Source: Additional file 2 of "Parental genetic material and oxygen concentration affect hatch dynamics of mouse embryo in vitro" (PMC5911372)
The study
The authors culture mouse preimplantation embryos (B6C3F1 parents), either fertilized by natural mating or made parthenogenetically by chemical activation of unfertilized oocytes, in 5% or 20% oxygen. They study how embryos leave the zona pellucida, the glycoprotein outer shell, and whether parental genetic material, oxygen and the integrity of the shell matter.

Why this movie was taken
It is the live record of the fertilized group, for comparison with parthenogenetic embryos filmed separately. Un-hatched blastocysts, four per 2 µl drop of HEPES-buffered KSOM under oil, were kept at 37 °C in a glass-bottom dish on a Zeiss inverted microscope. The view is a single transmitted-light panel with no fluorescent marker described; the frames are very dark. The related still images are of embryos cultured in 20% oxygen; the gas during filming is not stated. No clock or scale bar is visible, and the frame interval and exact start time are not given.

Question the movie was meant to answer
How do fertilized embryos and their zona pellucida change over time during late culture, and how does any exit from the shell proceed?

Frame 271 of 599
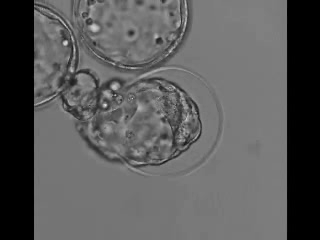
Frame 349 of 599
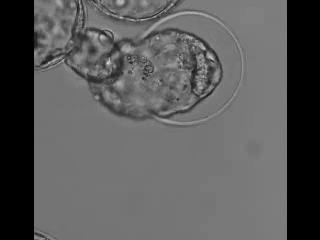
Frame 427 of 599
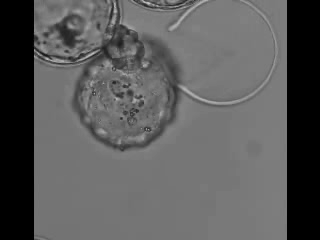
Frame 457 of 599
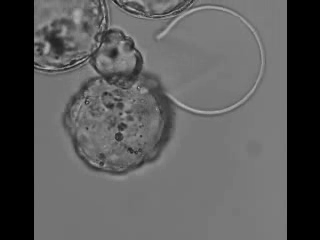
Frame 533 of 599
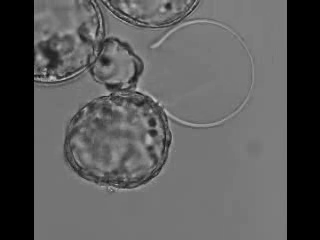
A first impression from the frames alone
Zona mouth is much narrower after exit than the waist that passed through it, so the lips may spring back although the shell's diameter does not. Seen: from 271 to 393 the embryo where it crosses the zona edge spans roughly two-thirds to three-quarters of the shell diameter. Once empty, the visible mouth is about half a diameter at 427-457 and about two-fifths at 563-573, when both lips are clear. Shell diameter stays nearly constant. The lip segments also look straighter than the rest of the arc. Inference: the rim may be held apart by the embryo and hinge back elastically like flaps, while the rest of the shell has set permanently. An empty zona would then under-report the hole size used for hatching. Part of the narrowing could come from the embryo hiding one lip until about 546, or from shell rotation.

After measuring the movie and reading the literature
Empty egg-shell's narrow mouth may be hidden rim
In one mouse embryo filmed while hatching, the empty shell's mouth looks about 40% narrower than the waist that went through it, but much of that could be rim hidden by the embryo or out of focus, so elastic spring-back is possible but not shown.

The decisive test is missing: while the embryo sits in the mouth, the rim beneath it cannot be seen. What follows concerns one shell.

A blastocyst leaving its zona looks like a dumb-bell with a waist at the shell's edge. The first reader saw that the empty shell's mouth is narrower than that waist and proposed that the lips spring back.

The narrowing is there. Before exit the shell spans 75-78 px at its visible ends in 11 of 11 clean frames, 0.70-0.73 of its diameter. With both lips followed, in 3 of 3 frames at 519-541, it spans 45-48 px, 0.43-0.46.

Much of this is probably not movement. In 4 of 4 frames at 414-423 the lower rim still seems to end where it did before, because embryo lies over it; as the embryo shifts, the rim shows 20 degrees or more further round. The apparent end also depends on the optical section: in one event at 546-549 the empty shell jumps, its line thickens, and the upper lip seems to move 15 degrees. The lips were already straight with the embryo in place.

Two faint lines run from the lips to a point near the shell's centre, each present in 31 of 32 distinct frames and deeper than rotated controls. I infer the out-of-focus edge of a pointed tear, of which the in-plane mouth is one chord. A crease or shadow is not excluded, and the lines fade after 550.

Other measurements go the other way. Between the same two angles the chord falls from about 77 to 67 px, and a wall 6-8 px out of round becomes circular. That is a third of the change and fits elastic relaxation. Visible arc length grows by only 10-15 px, the upper lip also reads further in with little embryo over it, and no narrower neck is seen in the embryo. But the change coincides with a shift and refocus at 399-405, so rotation could do the same. I had meant embryo contraction as a control; its size inside the shell hardly differed, so it tells nothing.

The two other hatching movies cannot test this. The paper does not report mouth width after exit in the passages read, and Fig. 4a shows empty shells as nearly complete rings. Narrow and wide slits in empty pig shells are known. What remains is a caution about reading an opening from one plane; spring-back is possible but unproven.

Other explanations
1. Elastic spring-back of the lips (first reading). For: about 10 px narrowing at fixed angles, and a flared wall that becomes round; the small gain in visible arc length suggests that revealed rim alone may not be enough; the rim chord reads a little wider (79.5-81 px) at 369-381, though in poor traces. Against: the change coincides with a sudden shift and refocus at 399-405. An intended control, whether the rim narrows when the embryo shrinks, is uninformative: the part inside the shell reaches 0.50-0.58 of the radius at 271-285 and 0.55-0.63 at 342-354, so load hardly differed. Real relaxation of 10 px or more: about 40%. As main cause: about 25%.
2. Rotation of the shell at 399-405, bringing another chord of the opening into view. For: sudden shift and altered line thickness. Against: nothing decisive. Contributes: about 50%.
3. Focus alone. For: fitted radius falls from about 52 to 50.5 px at 546-563 with a thicker line, enough for the last step from 47 to 42 px. Against: 519-541 are near the equator. Whole effect: under 10%.
4. The faint lines are a crease or lip shadows rather than a tear edge: about 35%.

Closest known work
PMC4412630 (passages opened), nearest: empty pig zonae after hatching have slits of varied width, narrow, large or 'Pac-Man' shaped. Same: an empty shell can show a narrow slit. Differs: pig parthenotes, no before/after comparison, no mechanics. Left as new: only the before/after comparison in one mouse shell.
PMC4682972 (passages opened): mouse hatching openings measured on photographs, 25 um cut-off for '8' and 'U' shapes. Differs: no test of occlusion, tilt or width after exit in the passages read.
PMC5383253 (passages opened): time-lapse of '8'-shaped mouse hatching with the same cut-off; no width after exit in the passages read.
PMC10136587 (seen in search only): oocyte zona is viscoelastic; not hatched shells.
Searches returned no direct test of rim recoil.

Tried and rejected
Wide-range automatic circle search locked onto the embryo or neighbours, discarded. Contour following failed at 288-294 and wanders at 360-381. The automatic lip finder fails at most frames from 507 to 543 (neighbour's halo), and from 549 includes a faint out-of-focus tail of the upper lip; an earlier run crashed. The embryo-contraction control was withdrawn because embryo size inside the shell hardly differed between the two windows. Repeating the test in Additional files 3 and 7 failed.

